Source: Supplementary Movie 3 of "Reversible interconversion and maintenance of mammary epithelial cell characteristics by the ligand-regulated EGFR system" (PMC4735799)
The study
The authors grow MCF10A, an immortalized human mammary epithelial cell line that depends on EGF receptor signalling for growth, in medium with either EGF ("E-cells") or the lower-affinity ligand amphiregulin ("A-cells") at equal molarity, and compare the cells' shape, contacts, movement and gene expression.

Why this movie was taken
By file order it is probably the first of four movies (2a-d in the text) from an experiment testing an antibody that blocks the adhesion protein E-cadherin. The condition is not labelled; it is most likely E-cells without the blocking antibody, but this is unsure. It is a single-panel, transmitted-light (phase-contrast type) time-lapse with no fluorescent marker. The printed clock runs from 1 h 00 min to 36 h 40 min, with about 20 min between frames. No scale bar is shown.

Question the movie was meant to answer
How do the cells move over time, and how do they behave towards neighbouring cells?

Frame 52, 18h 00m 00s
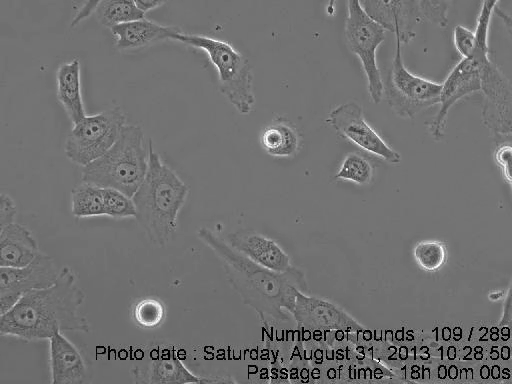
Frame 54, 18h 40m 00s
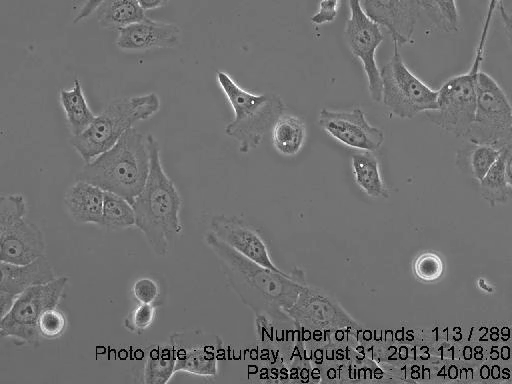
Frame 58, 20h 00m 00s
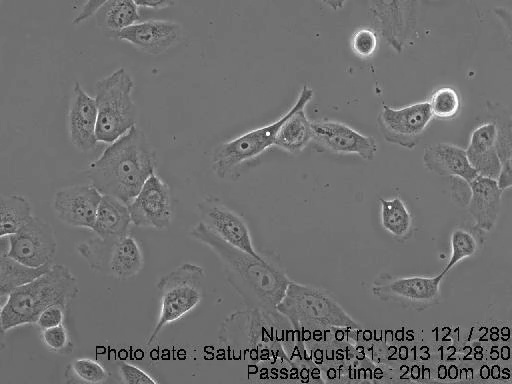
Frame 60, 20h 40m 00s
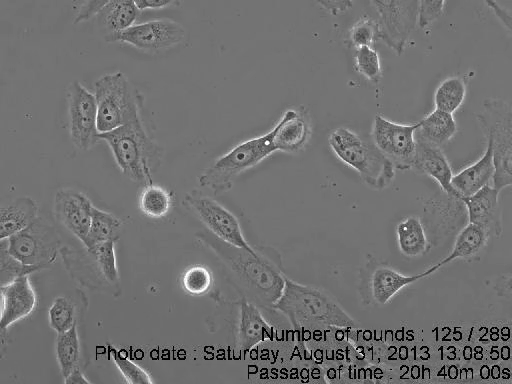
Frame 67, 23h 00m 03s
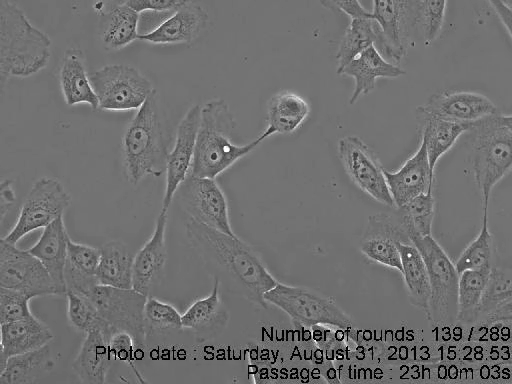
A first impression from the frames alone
A newborn daughter overlaps its sister for over five hours, then the two separate side by side. Seen in frames: at 18h a round bright daughter sits partly over its flattened sister. From 18h40m they share one outline with a rounded body pressing on a displaced nucleus. By 23h20m two nuclei lie side by side, and a sharp border follows, with no new sphere or furrow. Established knowledge: mitosis can promote cell-in-cell invasion in other epithelial cells, and some internalized MCF10A cells escape. Inference: either transient sister-in-sister invasion with live release, or simple stacking because one daughter regained substrate adhesion late. Phase contrast cannot tell inside from on top.

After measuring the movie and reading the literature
Newborn sister cells stay stacked for five hours
After one mammary cell divided, one daughter stayed round and lay over, or possibly inside, its already flattened sister for about five hours before both ended up alive side by side; this was seen in full once.

What cannot be decided comes first: one phase-contrast plane without a membrane label cannot show whether the round daughter was inside its sister or on top of it. The full event was seen once, in about 18 rounding or division events viewed in this movie.

The first reader's observation holds. An isolated cell rounds up at frames 48-49. By 17h40 (frame 51) it has become one flattened daughter and one smaller bright ball partly over it. The ball loses its halo but stays rounded, the pair shares one compact outline, and the sister's nucleus is bowed along the rim, later moving from the right side to the bottom. At frame 68 (23h20) two clear nuclei lie side by side, with a bright straight border from frame 69; two separate living cells remain to frame 88. Continuous frames exclude a new division or an incoming cell. The covered nucleus is blurred (9.8-12.8) until release, then 16-18, while its sister stays at 19-23. That confirms the overlap but fits both readings.

I favour an out-of-plane division with late respreading of the upper daughter, about 60%. The last mitotic frame is nearly round with a doubled rim, whereas about 16 of 18 events here were side by side straight after cleavage. A second event, frames 103-108, passes through concentric rings to a bright ball over a flattened cell, but the movie ends after about an hour. Three things count against simple stacking: the bent nucleus, the five-hour duration, and the early loss of halo, since balls over cells elsewhere (second event; one in s2) stay bright. Transient sister entosis therefore stays at about one in four, and partial wrapping at about 15%.

No full repeat was found in four other movies: 0 of 7, 10, 5 and 9 event strips in s2, s5, s6 and s7. A compact pair in s6 resolves into two cells but its origin is unknown. s3 was only run through automatic detection. With one case, no link to ligand or E-cadherin antibody can be claimed.

The source paper's passages and the figures opened, including Supplementary Fig. 7 for this experiment, do not describe it. The nearest paper, PMC5505699, already shows one daughter invading the other in Cdc42-depleted adherent cells, and a review reports live release of internalized MCF10A cells. What is left is one tracked example. A z-stack with two membrane colours through such a division would decide.

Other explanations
(1) Transient mitotic entosis between sisters with live release, about 25%, n = 1 candidate. For: crescent nucleus (a described host feature), early halo loss, shared outline, sister nucleus swinging round the body, live separation. Published precedents: one daughter invading the other; release of internalized MCF10A cells. Against: no closed vacuole or full ring is resolved; the ball is partly outside at f51-53; published adherent cases are in Cdc42-depleted or DN-Rap1 cells or cancer lines. (2) Partial wrapping by the sister's lamella without enclosure, about 15%; not separable here. (3) New division or incoming cell at f62-68: excluded by continuous frames. (4) Drift or splice: unlikely; the sister nucleus stays sharp.

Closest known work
Nearest: PMC5505699 (opened, passages), Durgan 2017: in adherent culture, entosis during or just after mitosis in Cdc42-depleted 16HBE and in MCF7/HCT116 cells; permutations include one daughter invading the other. Same: newborn sister overlap in attached culture. Differs: internalization proven there by 3D imaging, not here; perturbed or cancer cells; their control cells divide parallel to the substrate, and misoriented division alone (aPKC depletion) did not raise entosis. PMC10907354 (opened, passages), review: cites release of 12-18% of internalized cells in MCF7 and MCF10A, normal afterwards. Differs: not sisters of a tracked division. PMC4949487 (opened, passages): adhesion sets spindle tilt (mean 5.5-9.7 degrees, HeLa) and unequal daughter attachment. Differs: small tilt, no hours-long stacking in the passages read. PMC4560831 (not opened; abstract opening): JAM-A and planar spindle orientation. Left as new: only one tracked, about five-hour sister overlap with live separation in attached MCF10A.

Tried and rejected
Footprint area of the pair: segmentation fails when neighbours merge, discarded. Automatic bright-sphere detection catches debris and misses low-contrast divisions, so outcomes were read by eye. s2 bright granular body f97-132: looks like dead material or debris, not a sister. s2 ball f53-64 over a cell: origin not seen, not counted. s7 early ring-like cell flattens by frame 3. s7 round bodies over cells around f81-85 are brief, not counted. s6 compact pair f28-44: possible doublet from plating or unseen division, not counted. Second division at release: rejected.

